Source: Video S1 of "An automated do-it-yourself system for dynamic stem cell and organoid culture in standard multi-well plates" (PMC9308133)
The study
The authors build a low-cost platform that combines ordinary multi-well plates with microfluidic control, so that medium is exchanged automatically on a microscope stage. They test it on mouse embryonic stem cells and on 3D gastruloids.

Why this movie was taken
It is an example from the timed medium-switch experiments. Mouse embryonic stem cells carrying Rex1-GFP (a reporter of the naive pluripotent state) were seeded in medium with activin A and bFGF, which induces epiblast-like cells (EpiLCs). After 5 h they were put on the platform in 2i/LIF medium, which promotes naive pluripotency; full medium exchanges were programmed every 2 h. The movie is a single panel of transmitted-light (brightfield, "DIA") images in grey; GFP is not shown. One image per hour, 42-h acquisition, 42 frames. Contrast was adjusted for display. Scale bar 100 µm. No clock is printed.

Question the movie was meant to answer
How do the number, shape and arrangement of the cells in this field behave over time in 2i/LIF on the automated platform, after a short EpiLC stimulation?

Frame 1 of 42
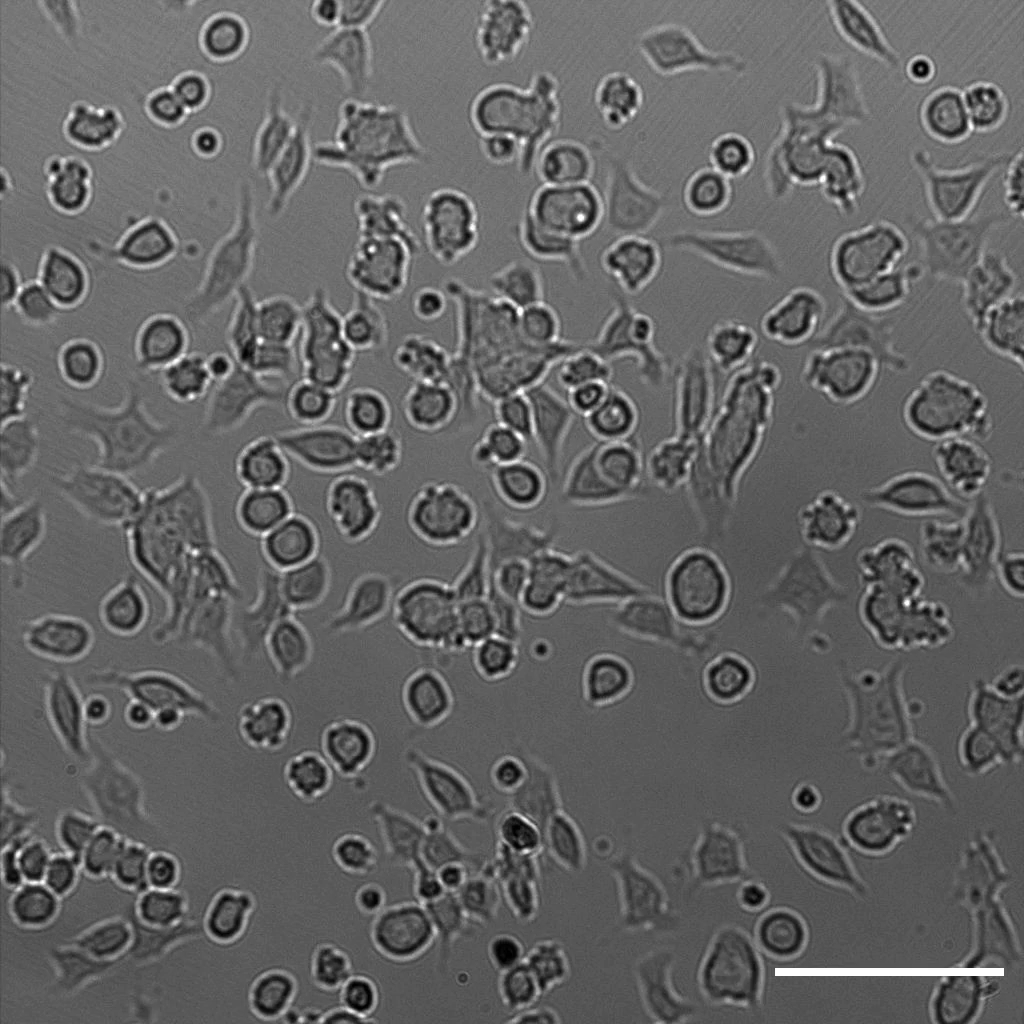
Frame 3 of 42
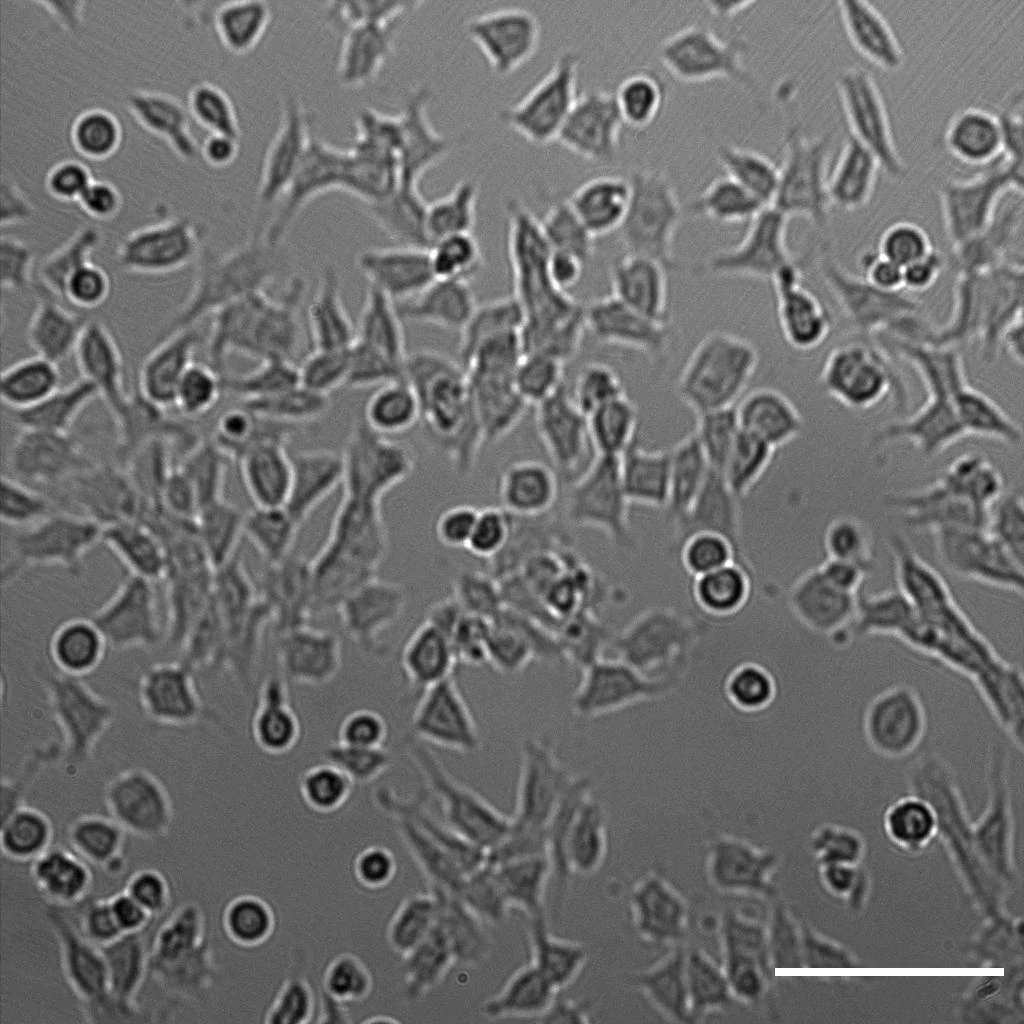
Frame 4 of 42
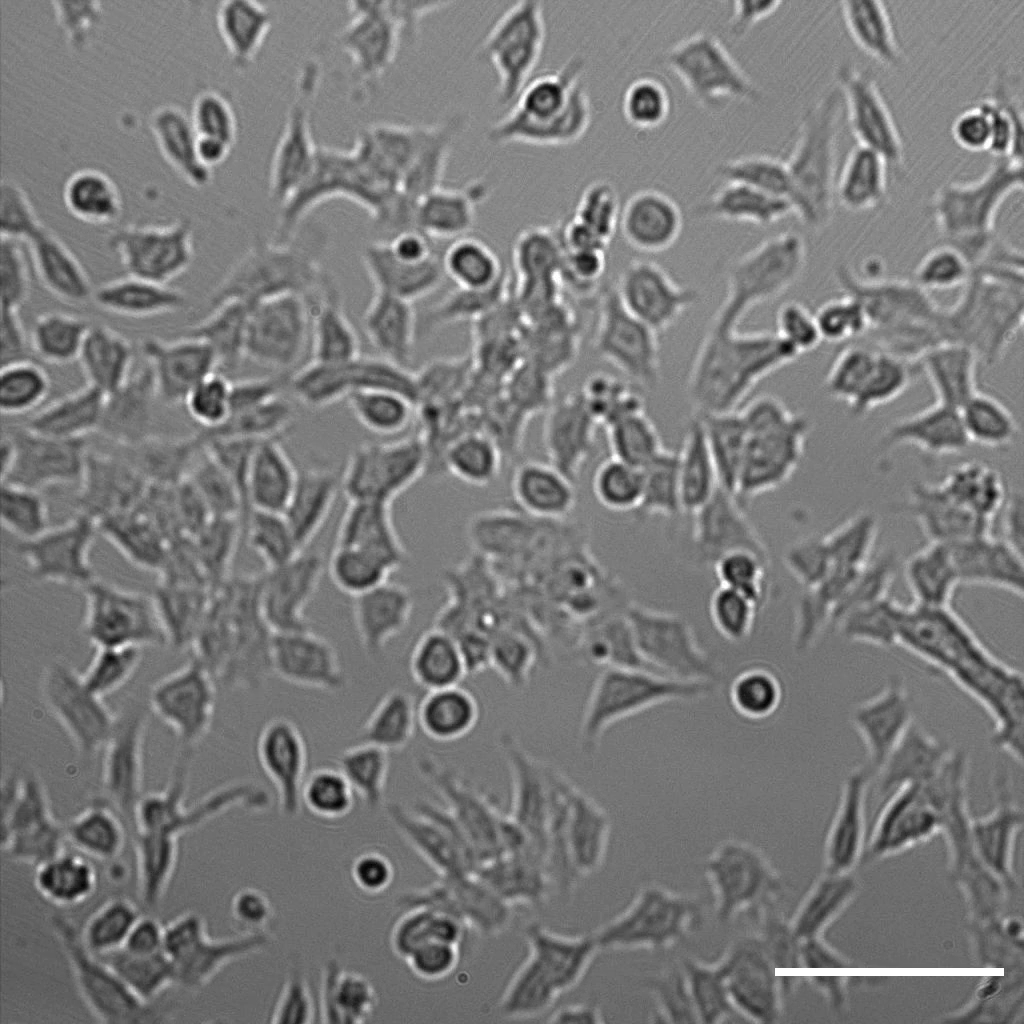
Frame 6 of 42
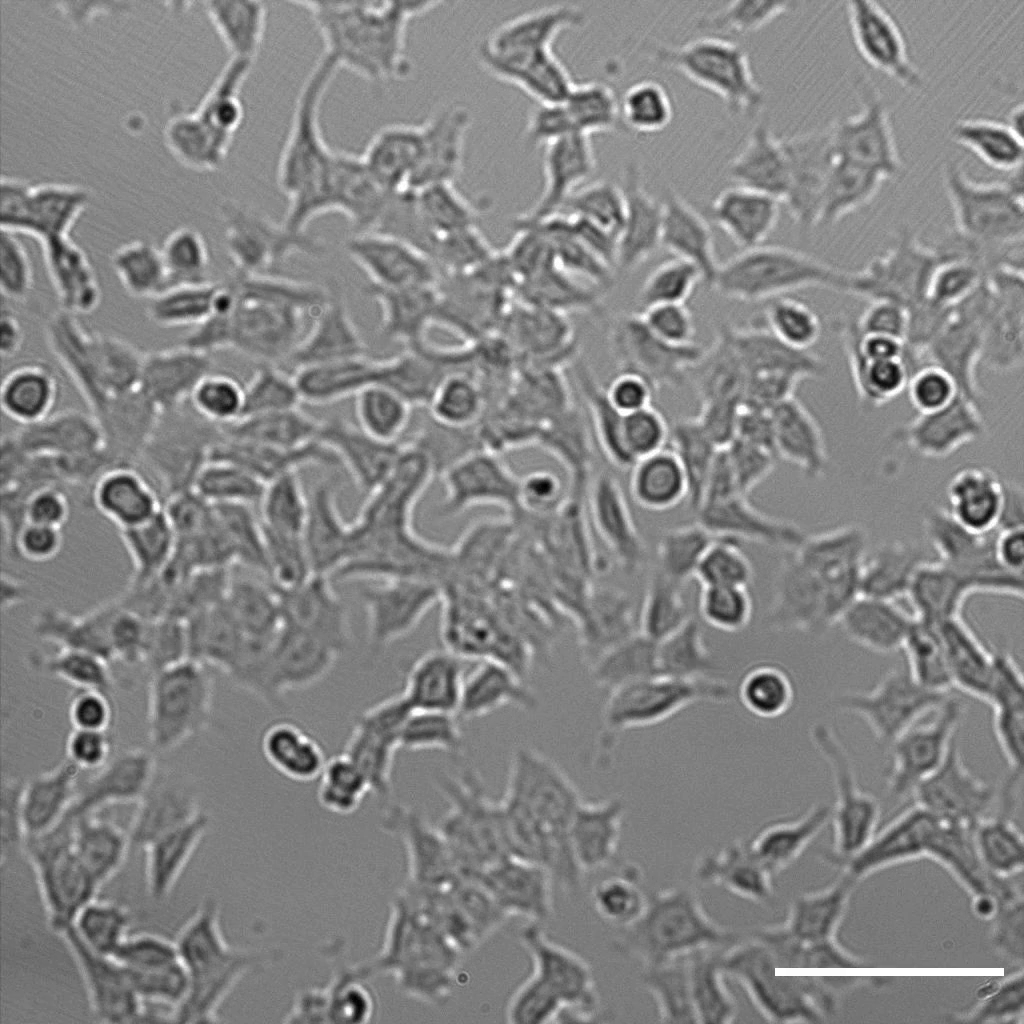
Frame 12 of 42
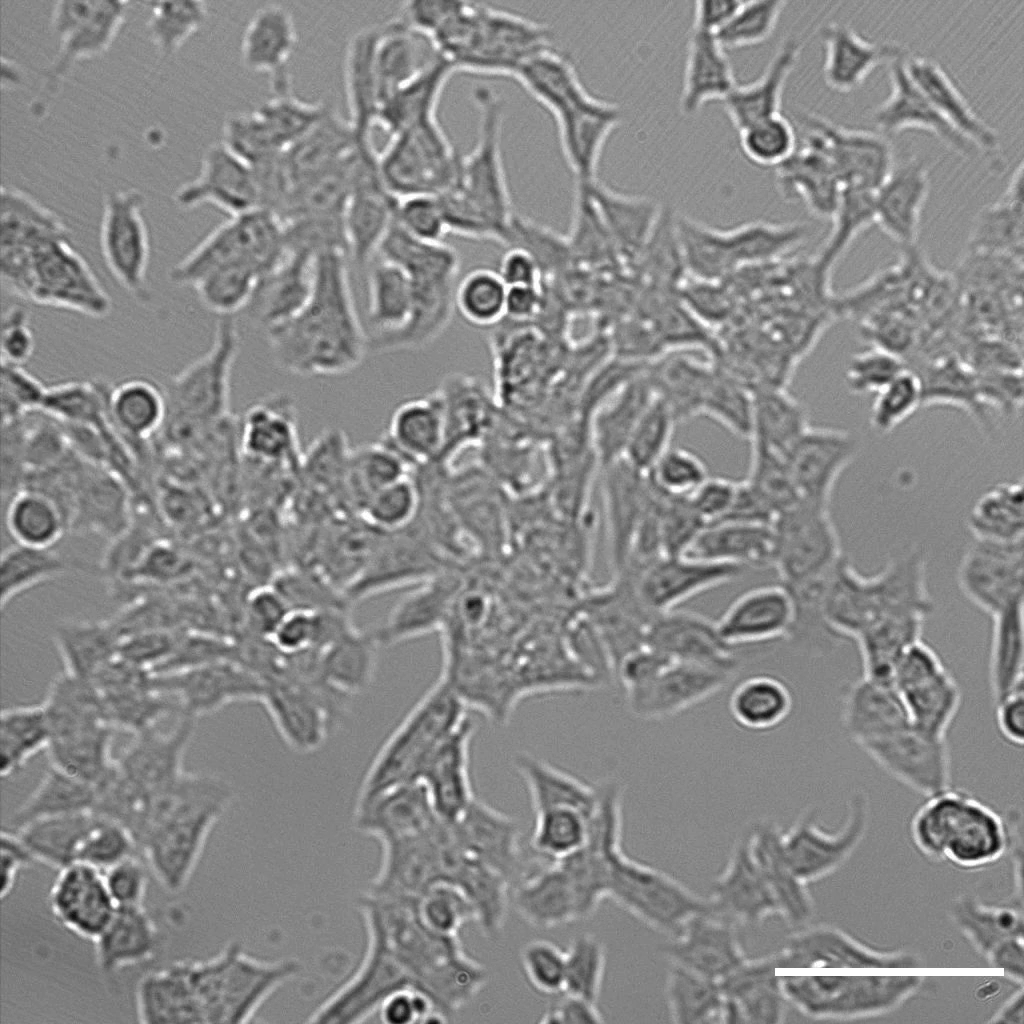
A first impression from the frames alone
ES cells in 2i/LIF build a flat, almost confluent sheet instead of domed colonies. Seen: bare ground falls from roughly 40% to a few per cent, and no stable dome forms in 41 h despite frequent round pairs and refreshed 2i/LIF. Known: naive mouse ES cells in 2i/LIF commonly form compact domed colonies. Inference: a short activin/FGF pulse during attachment may set a lasting adhesive, spread state. A strongly adhesive coating, high density, or inadequate inhibitor dose or delivery could give the same result. If Rex1-GFP stays high, colony shape and naive identity would be uncoupled here.

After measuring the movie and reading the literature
Naive-reporter stem cells grow flat, not domed
In one filmed field, mouse stem cells returned to naive medium after a short differentiation cue grew into a flat, almost complete sheet instead of mounds, while the paper reports 97% of cells in that condition positive for the naive-state reporter; the sticky fibronectin coating is the likeliest but untested reason.

The test that would settle the cause cannot be run: the paper shows no unprimed well on the same coating, and no z-stack. What follows is one field of one well.

Mouse embryonic stem cells in 2i/LIF are usually pictured as compact, domed colonies. Here they do something else. They begin as many single cells, flatten within about three hours, join into low islands and finally close into a sheet. Bare ground falls from 0.2-0.5 of the field, depending on the mask, to about 1% at frame 42; on the stricter mask the fall only starts near frame 16. In 8 of 8 sampled frames the rims of islands and gaps carry a faint halo (0.19-0.23), about three times weaker than round bodies measured the same way (0.60-0.74). I saw no multicell dome in the late frames viewed. Of 3,550 round-body detections, 43 stayed put for five more frames, none by chance: rounding is mostly brief, with a small real exception. The observation stands, but late layering cannot be excluded in a single brightfield plane.

The reader could not see fluorescence. The paper gives it as an endpoint: 97.3% Rex1-GFP positive for this condition, equal to 2i/LIF batch culture, with tracer showing the medium arrived at hour zero. So flat shape and naive-reporter expression coexist, as the reader's conditional sentence proposed. The reporter is blunt, however: cells given 23 h of EpiLC medium before 2i/LIF also score 98.7%. Fig 2D draws this endpoint as a round cell and the text never describes colony shape.

The proposed cause, a lasting memory of the activin/FGF pulse, is weakly supported. EpiLC cultures are seeded on fibronectin, stocks on gelatine. By approximate hand count in the central quarter, about 30 of 45 cells were still round at frame 1 and about 11 of 40 at frame 4, so much spreading happened under 2i/LIF. The field was crowded. Spread ES cells are known on laminin or E-cadherin in 2i+L (PMC7875115), and a fibronectin monolayer despite LIF (PMC4348401). I favour adhesion plus density, about 60%.

One result speaks against that: unprimed cells in 2i/LIF on fibronectin, somewhat less concentrated, were domed after a night (PMC8616278). Coating strength, density, cell line, weak inhibitor (PMC6451320) or the pulse could make the difference.

The other movie opened shows a gastruloid and cannot help. This is a new case of a known kind: substrate can separate ES cell shape from naive identity.

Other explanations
1. Lasting memory of the 5 h activin/FGF pulse (about 12%). For: unprimed cells on fibronectin can dome (PMC8616278). Against: about two thirds of cells counted were still round at frame 1, and spread under 2i/LIF; a delayed effect of the pulse is not excluded. No unprimed control. 2. 2i/LIF weak or partly lost (about 13%). For: flattening is a listed sign of suboptimal N2B27, and PD/LIF cells are flatter than cells with CHIR (PMC6451320); medium was held at 37 °C for up to 48 h. Against: tracer plateau and GFP+ equal to batch 2i/LIF (97.3% each). But GFP+ was also 98.7% after 23 h of EpiLC medium then 24 h 2i/LIF, so the reporter is a blunt test. 3. Crowding alone (about 9%): explains confluence, not low island edges at f6-f18. 4. Hidden multilayering, flatness overstated (about 6%): edges stay low but the interior late is unresolved.

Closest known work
Nearest: PMC7875115 (opened): ES cells on laminin or E-cadherin 'display spread morphologies even in 2i+L', and spreading is separated from exit. Same: flat cells in naive medium. Left new: fibronectin, after a brief EpiLC pulse, 42 h to confluence on an automated platform. PMC4348401 (opened): with LIF, multilayered colonies on every substrate except fibronectin, where ES-D3 spread into a monolayer; differs by lacking the inhibitors and the pulse. PMC8616278 (opened): 2i/LIF cells on fibronectin make domes; counter-example without pulse, only overnight. PMC6451320 (opened): flattening as quality warning. PMC3898852 (opened): strong fibronectin spreading linked to differentiation in LIF; here GFP is reported to stay on. PMC4864893 (opened): adhesion rises at ground-state exit.

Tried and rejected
A local-contrast dome detector failed: sheet texture merges into one region. The first edge-versus-round halo comparison used unequal windows and was replaced by a matched one, which shrank the contrast from 4-6 to about 3 times. Persistence was re-run with a shifted-position chance level. Non-delivery of 2i/LIF is unlikely from tracer and GFP. Drift, focus and saturation do not explain gap closure. Searches found no paper with this pulse plus 2i/LIF on fibronectin read out as shape.

